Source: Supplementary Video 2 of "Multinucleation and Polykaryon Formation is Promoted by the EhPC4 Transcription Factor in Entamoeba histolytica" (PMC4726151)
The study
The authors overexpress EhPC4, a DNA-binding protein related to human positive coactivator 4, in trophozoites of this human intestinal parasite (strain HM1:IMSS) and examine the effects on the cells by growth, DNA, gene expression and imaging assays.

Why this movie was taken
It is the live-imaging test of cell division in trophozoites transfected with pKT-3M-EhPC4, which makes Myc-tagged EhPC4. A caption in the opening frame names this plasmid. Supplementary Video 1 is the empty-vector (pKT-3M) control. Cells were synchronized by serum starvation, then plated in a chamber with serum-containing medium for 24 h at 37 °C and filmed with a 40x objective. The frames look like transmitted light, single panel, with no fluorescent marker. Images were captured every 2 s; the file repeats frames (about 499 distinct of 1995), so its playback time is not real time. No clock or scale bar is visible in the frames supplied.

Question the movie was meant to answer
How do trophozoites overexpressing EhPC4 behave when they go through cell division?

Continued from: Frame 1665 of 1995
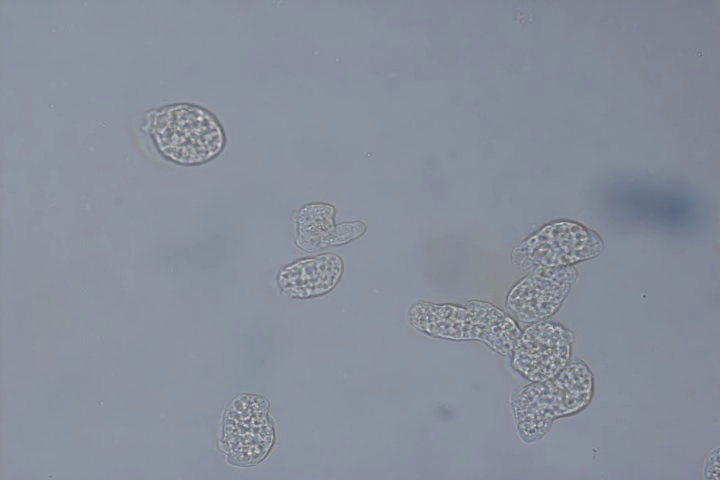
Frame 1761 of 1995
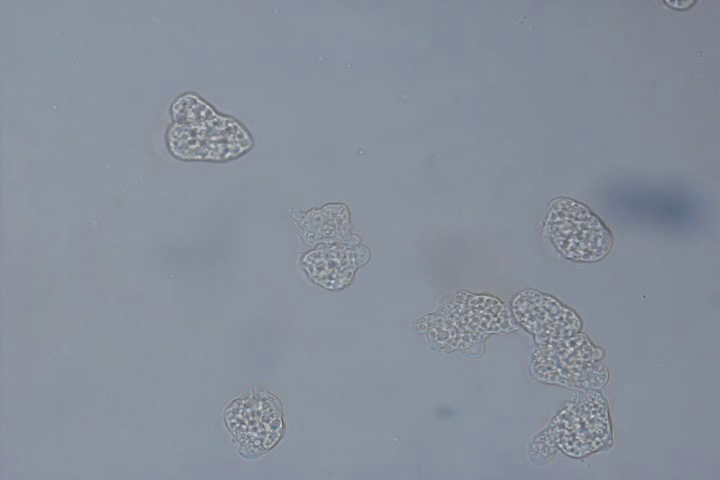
The two possible sisters now behave as one cell, which strengthens the case that separation failed. Over about 32 seconds the smaller sister's end narrowed as the larger end broadened, and the whole gathered into one compact, granule-filled body with no boundary across it. The former smaller end became a ragged, blebbing tail, probably a shared uroid, as expected if one contractile cortex now drives endoplasm forward. A widened bridge still explains this best, though fusion or a hidden membrane remains possible, and nuclei cannot be seen.

The neighbour above the merged body provides a contrast: it let go of the uppermost cell at a point contact, flattened against the merged body, then drew back to a narrow contact, keeping its outline throughout.

The thin left-central cell's necked lobe was absorbed, so it was not dividing unequally. The upper-left cell extended and filled a lobe, and has just formed a cleft, too recent to call a furrow.

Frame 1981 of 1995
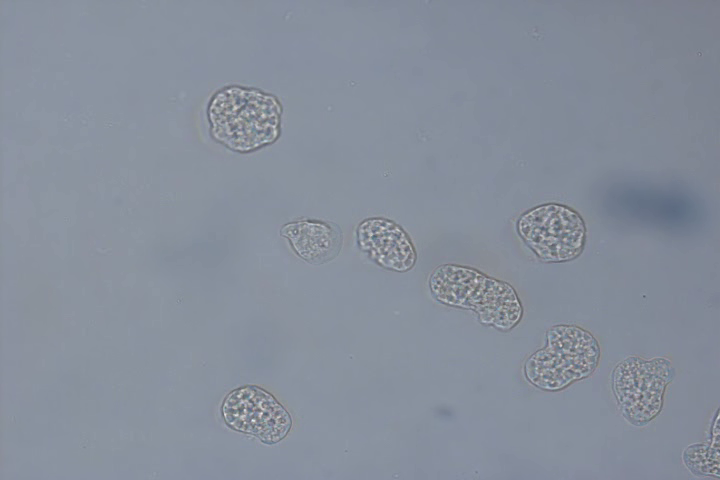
The possible sisters continue to behave as one amoeba, so no completed division has been seen. Over about 73 s the merged body let go of its neighbour, pushed a lobe out beside its former ragged tail, and became two-lobed. A one-sided cleft then bent it into a V, but within about 10 s it refilled into a long cylinder with continuous granular endoplasm. The shallow waist at the end is no more advanced than earlier ones that relaxed. The body covers about nine-tenths of the two sisters' summed area before they met, so neither is hidden under the other. Shared contraction and pressure fit one cortex around one cytoplasm, so failed separation through a widened bridge remains likeliest. It would probably leave a binucleate cell, though fusion cannot be excluded and no nuclei are visible.

Its two cluster neighbours and the left-central pair each narrowed their contacts and parted without a visible bridge, as adhering cells would. The upper-left cell's cleft vanished, so it was not a furrow.

One pair cannot tie this outcome to EhPC4; that needs many divisions scored against the vector control, and nuclear counts.

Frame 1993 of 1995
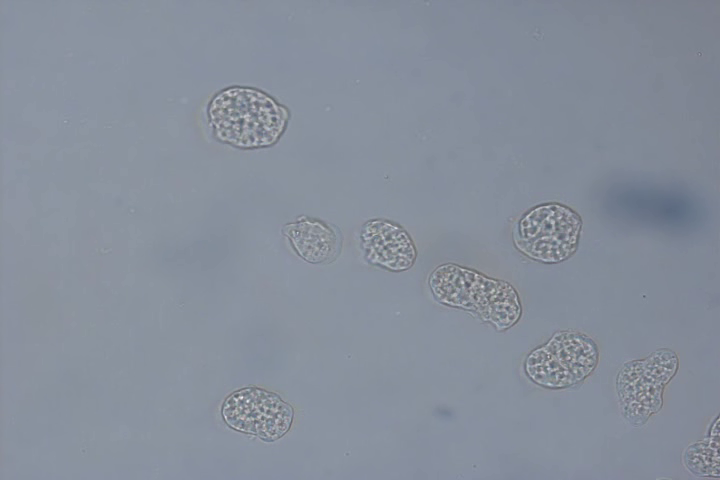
Pressure-driven lobes still dominate the last few seconds (about 4 s), and no division is completed. The far-right trophozoite shows the cycle best: a short, partly clear lobe lengthened into a granule-filled arm on a broad neck, so endoplasm flowed in behind the advancing cortex. The cell at upper right pushed out a clear crescent that granules have not yet entered, probably a fresh bleb where membrane lifted from its actin cortex, and the upper-left cell began a smaller one as its scalloped outline smoothed.

The notch in the cell beside the far-right one became shallower, the opposite of a progressing furrow. The merged body keeps its shallow waist, now indented a little on both sides, but granular endoplasm stays continuous across it. Four seconds is too short to exclude a new furrow, though similar waists relaxed earlier.

The movie therefore ends with failed separation of one pair as the likeliest reading; whether extra EhPC4 caused it, or left two nuclei in one cell, remains untested here.

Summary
Entamoeba trophozoites crawl when actomyosin contracts the cortex and pressure drives out clear lobes, which granular endoplasm then fills. Division probably relies on the same machinery: the daughters must crawl apart and break a cytoplasmic bridge. Each distinct image fills about six file frames, so at 2 s per image the movie covers roughly 11 min.

Most cells crawled, adhered and parted with intact outlines, and their waists usually relaxed within seconds. One pair, possibly sisters, behaved differently. A short, clear neck joined them in the first 20 s, and a broad, granule-filled neck by 1.2 min (frame 213). That neck thinned to a thread by 1.8 min (325). The thread shortened by 2.4 min (441), stretched again by 3.8 min (681), and seemed lost at about 4.6 min before reappearing near 4.9 min. From about 5.6 min both cells lost their tapers, and no link was seen for over 3 min. Near 9 min a link returned and thickened into a granular neck within about 10 s (1665), and by 9.8 min (1761) they behaved as one body. That body remained single to the end, with a shallow waist (1993).

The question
The movie answers this partly. No trophozoite is seen to complete a lasting division. One linked pair repeatedly drew apart and together, then apparently became one cell (frames 213, 325, 441, 681, 981, 1089, 1665, 1761, 1981). The likeliest reading is failed separation, which would probably leave a binucleate cell. In other work on E. histolytica, 8 of 40 divisions ended with the bridge contracting and the halves fusing (PMC2659751), so this outcome alone is not abnormal.

In the empty-vector movie, one linked pair also widened and narrowed its neck for minutes, drew it to a thread, and then stayed apart for the last two minutes or so. That differs in the direction the experiment expects, but it is one pair in each movie, and the EhPC4 pair itself looked separate for over 3 min before merging.

The evidence has other limits. No furrow was seen forming this pair, so their sisterhood is inferred. The long period without a visible link, and a neighbour entering the gap without dragging either cell (1509), leave a real break followed by fusion possible. Nuclei cannot be seen. The movie cannot show that EhPC4 caused the merging.

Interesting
1. Apparent separation was reversible twice: once early (neck, gap, wide neck; 1 to 213) and once late (1089 to 1665). A hidden bridge may have contracted and widened, or separated cells may have fused. I am fairly sure that they merged, because the final body covers about nine-tenths of their summed area and has one outline, but unsure how. Membrane and nuclear labels with focal stacks, plus photobleaching of a cytoplasmic marker in one cell, would test continuity before and after merging.

2. Dumbbell shapes and clefts repeatedly relaxed, often within 5–20 s (lower left-central cell, 1089; smaller sister, 1509). They are probably motility shapes, though some could be abandoned furrows. I am fairly sure that most were not productive furrows. Labelled actin and myosin II with nuclear tracking could distinguish these, and scoring waist and bridge lifetimes in vector controls would test for an EhPC4 effect.

3. A neighbour entered the sisters' gap around 1509 and withdrew, and the pair later merged. "Midwife" assistance may need a taut bridge or an attractant, or the approach may have been chance. I have low confidence in any causal link. Many approaches should be compared with random crawling, including the effect of medium from dividing cells.

